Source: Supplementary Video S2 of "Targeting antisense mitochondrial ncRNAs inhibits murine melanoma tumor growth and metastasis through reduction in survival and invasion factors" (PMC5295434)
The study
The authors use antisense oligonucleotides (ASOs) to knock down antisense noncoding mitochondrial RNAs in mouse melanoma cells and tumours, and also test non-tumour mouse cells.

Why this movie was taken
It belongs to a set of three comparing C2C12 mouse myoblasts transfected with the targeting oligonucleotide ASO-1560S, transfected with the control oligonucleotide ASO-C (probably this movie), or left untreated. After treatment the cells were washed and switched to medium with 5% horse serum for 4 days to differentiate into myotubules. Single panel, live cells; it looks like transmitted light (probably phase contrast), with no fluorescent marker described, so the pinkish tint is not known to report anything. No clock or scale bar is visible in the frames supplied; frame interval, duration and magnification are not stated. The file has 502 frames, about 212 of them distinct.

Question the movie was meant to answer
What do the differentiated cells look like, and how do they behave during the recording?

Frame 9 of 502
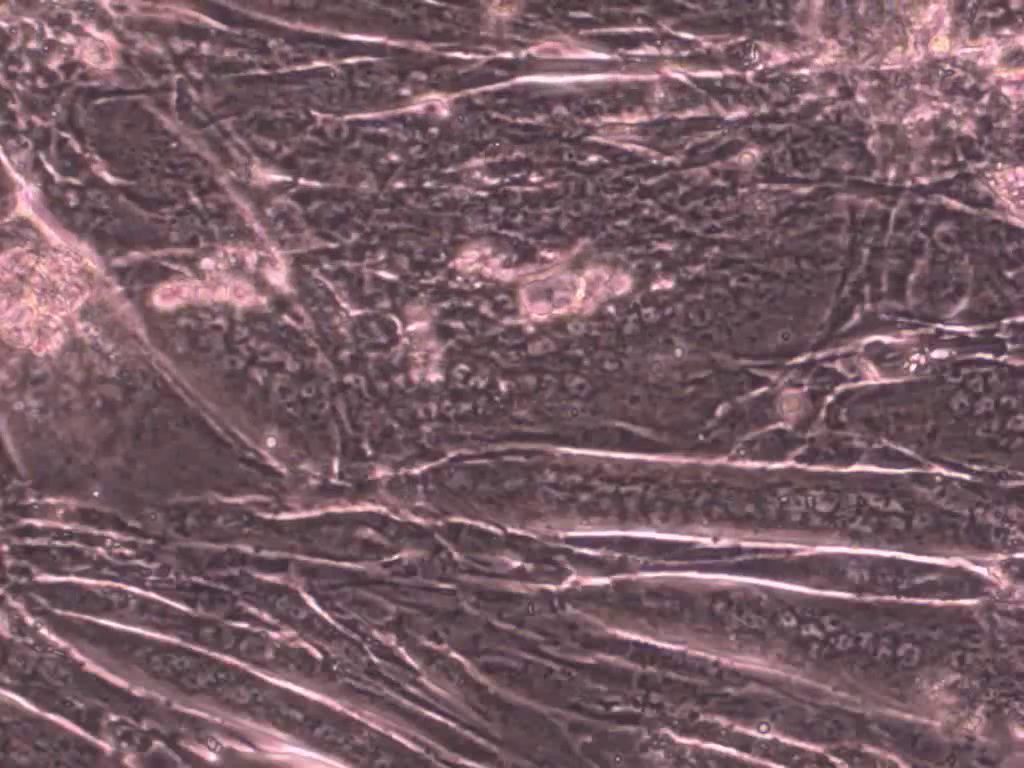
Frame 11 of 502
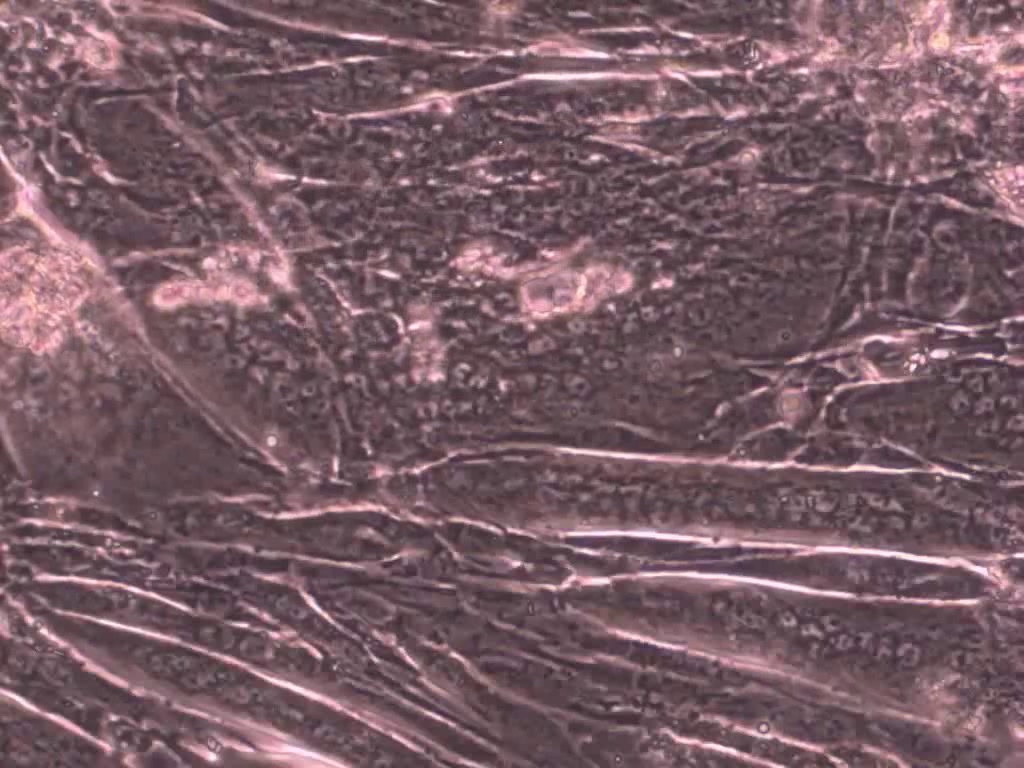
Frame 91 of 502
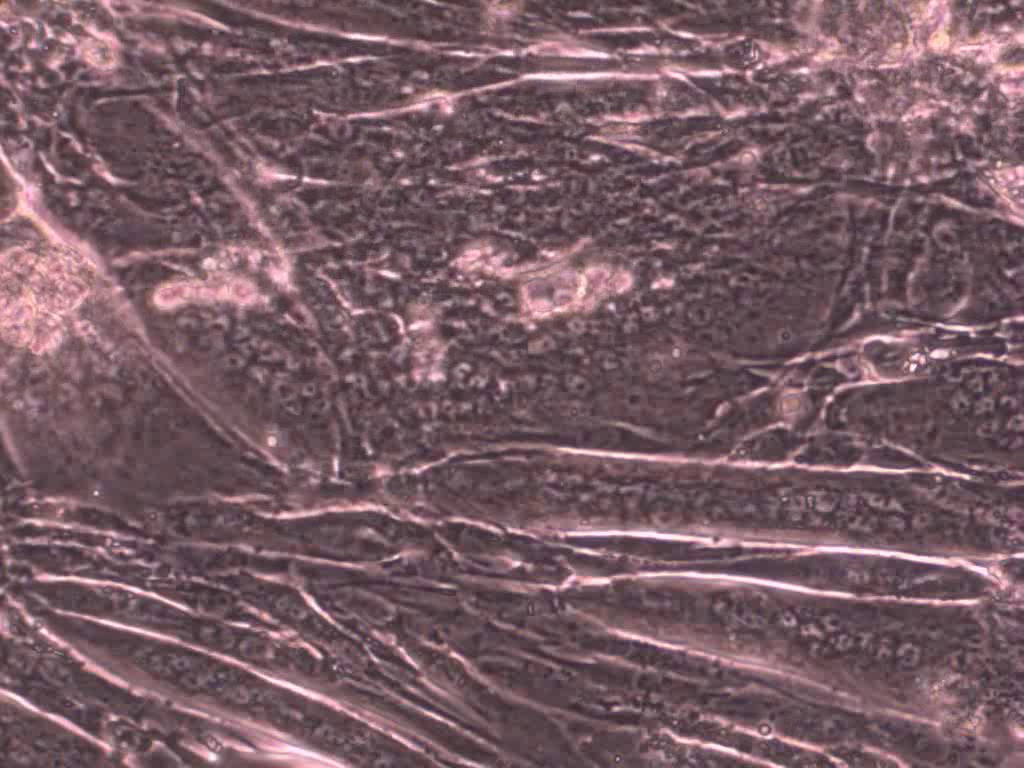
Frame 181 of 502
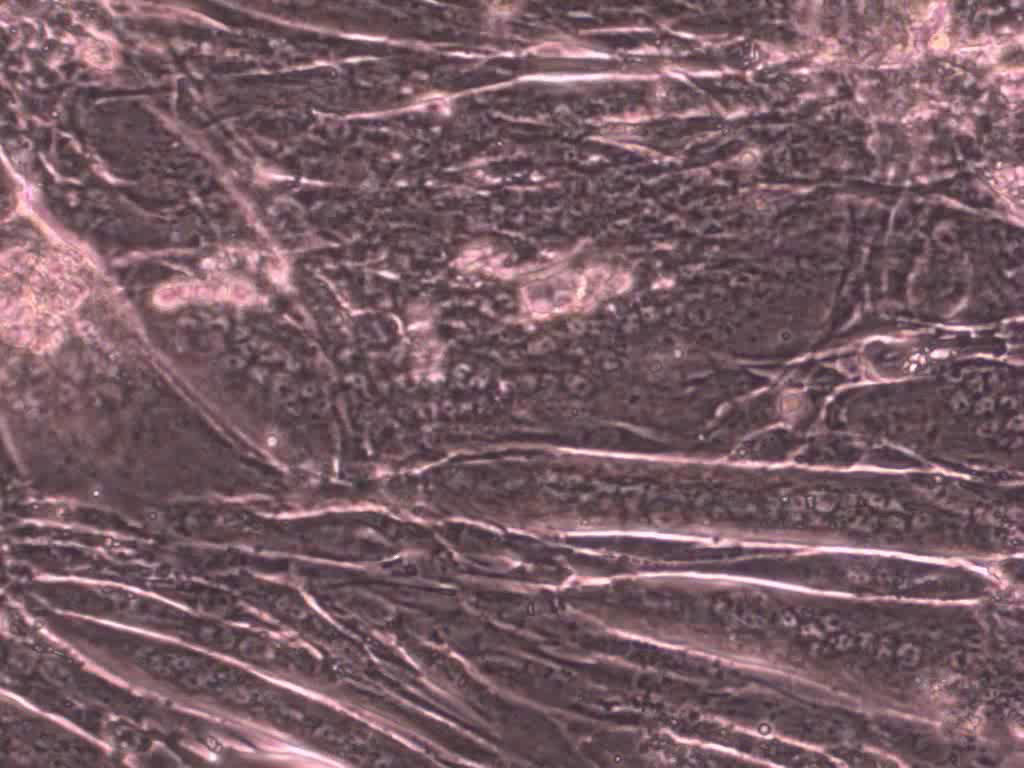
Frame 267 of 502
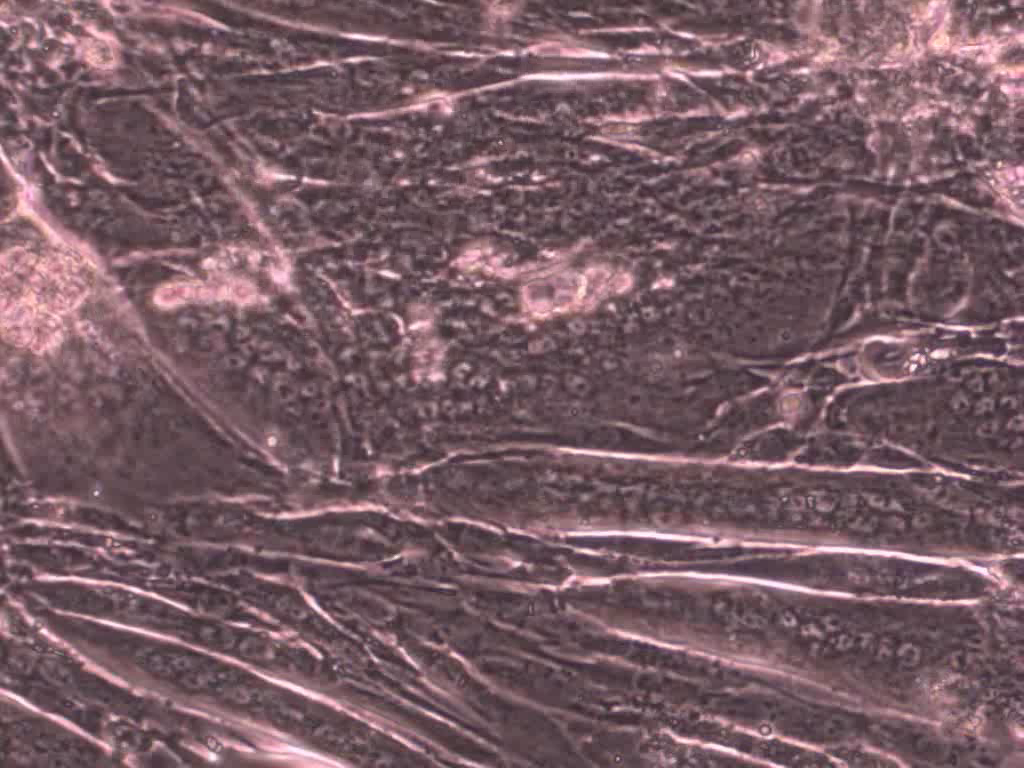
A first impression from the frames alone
Each beat stretches one part of the muscle while another part shortens. Seen, as measured in the earlier notes for the frame 9 to 11 contraction: displacement rises from almost nothing beyond the strand to a maximum among the central nuclei, then falls past the large clumps. That means about 2% stretch near the strand and a little over 1% shortening toward the clumps. Later beats keep a similar direction and size. Inference: sarcomeres are unevenly mature or active, so strong segments pull weak or passive ones in series. The stretched part is loaded at every beat, which could affect its later maturation. Nuclei mark this strain without a label.

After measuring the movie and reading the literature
A twitching muscle sheet also stretches its neighbour
In one movie of cultured mouse muscle cells, each of 49 twitches shortened one patch of the cell sheet and stretched the patch to its left, always in the same places; why that patch gives way is not known.

The decisive tests, calcium, sarcomere staining and cell outlines, cannot be run on this movie. So the cause of the pattern is inferred; the pattern itself is measured.

The movie shows a crowded sheet of C2C12 myotubes twitching about every ten frames. Supplement page 5 confirms it as Video S2, ASO-C. I mapped displacement from rest to peak for 49 beats with a tracker that recovers known shifts.

The first reader's observation holds. Tissue in the upper centre is pulled about 5 px right and up. Displacement starts near zero, peaks at x=310 and falls back to zero, so the left side stretches by 2.0% and the right side shortens by 1.1%, in 49 of 49 beats. Zone strains keep their sign in 49 of 49 and exceed every rest-pair null. No zones swap, and sliding layers are unlikely as the whole cause. Two corrections: the strongest shortening is along the bright top fibres, and the crowded nuclei mostly ride as a block.

The interpretation is weaker. Between two nearly fixed ends, shortening in one place must be repaid by stretch elsewhere, with or without uneven sarcomeres. I favour a contracting group dragging passive tissue on its left, at about 65%. The stretched side relaxes in step with the moving middle, as a follower should. Stretch peaks at the middle half of a crossing strand, in 43 and 49 of 49 beats.

Three results count against a simple version. At the strand's ends the peak is elsewhere (6 and 0 of 49). Texture is too disordered to show separate cells. And the right of the field relaxes later in 60 of 60 samples from 42 beats, so the contracting region is not uniform in time. Weak segments within one fibre remain possible, at about 20%. 'One part of the sheet' is established; 'one part of the muscle' is not.

The other two movies show repeatable patches of stretch and shortening in 4 of 4 clean scenes, 17 beats, so the pattern is not special to ASO-C. Their cell layout was not tested.

The source paper reports only normal contraction. The nearest paper opened, PMC4726327, already shows C2C12 sarcomeres shortening while lesions stretch, and says attached myotubes cannot shorten along their whole length. PMC10427763 notes uneven contraction along myotubes and tracks nuclei. What is left is a well-measured, larger-scale case in one field: real, mostly expected, of modest interest.

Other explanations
(1) Weak or immature sarcomeres in series within one fibre, the first reader's reading (about 20%). For: fixed zones in 49/49; delayed relaxation on the right in 60/60 shows regional differences; known for lesions in C2C12. Against: no continuous fibre traced, no sarcomere or calcium readout, and end-anchoring alone predicts the pairing. (2) Layers sliding past one another (about 5% as the whole cause). For: 1.8% shear at the strand, real warp residual 24%, not zero. Against: a synthetic two-layer image leaves 58% and the gradient is about 96 px wide, against about 20 px for a synthetic step. Local overlap not excluded. (3) Tilt or thickening changing apparent area (about 5% as the whole cause). For: 2D area +1.3% in the stretch zone, -1.3 to -1.6% in the shortening zones. Against: strain is mainly along the pull. (4) Travelling wave, or staggered activation of several cells (about 5%). For: relaxation is staggered. Against: the rise is seen together in every region at about 4-5 distinct frames per beat, too coarse to settle. (5) Drift, shake, compression or tracker error: rejected; 49/49 beats exceed every rest-pair null.

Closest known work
Nearest: PMC4726327 (passages opened). In contracting C2C12 myotubes normal sarcomeres shorten while non-contractile lesions are passively stretched (23 cells); it also says substrate-attached myotubes do not shorten across their entire length. Same: shortening and passive stretch in one contraction of the same cell line. Differs: micrometre lesions with a Z-disc marker under electrical pulses. PMC10427763 (passages opened): notes 'heterogeneity of contraction along the muscle cell' and uses myonuclei as reference points for velocimetry; no stretch map in the passages read. PMC3984432 (passages opened): image correlation for heterogeneous cardiomyocyte beating, method only. PMC4650824 (opened): only reference-list hits. PMC13574337 (abstract opening only): heterogeneous sarcomere dynamics in cardiomyocytes. Left as new: a tissue-scale, label-free map of a fixed stretched zone repeated over 49 beats, and the delayed relaxation on its right, in one field.

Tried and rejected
Drift or shake (rest-pair null in the same zones; 49/49 beats exceed it). Tracker bias (synthetic shift and step). Zones swapping from beat to beat (0/49 swaps). Simple two-layer sliding. My own earlier claim that all regions fall together: withdrawn, relaxation is staggered in 60/60 samples. My own claim that the stretch sits on the whole diagonal strand: narrowed to its middle half. Texture as proof of a separate cell: undecided, coherence 0.30. Opposite beat at frame 61 of the untreated movie: not a beat, a resting frame plus picture drift. A shared ~10-frame period in the three movies hints at pacing, but nothing read supports it.

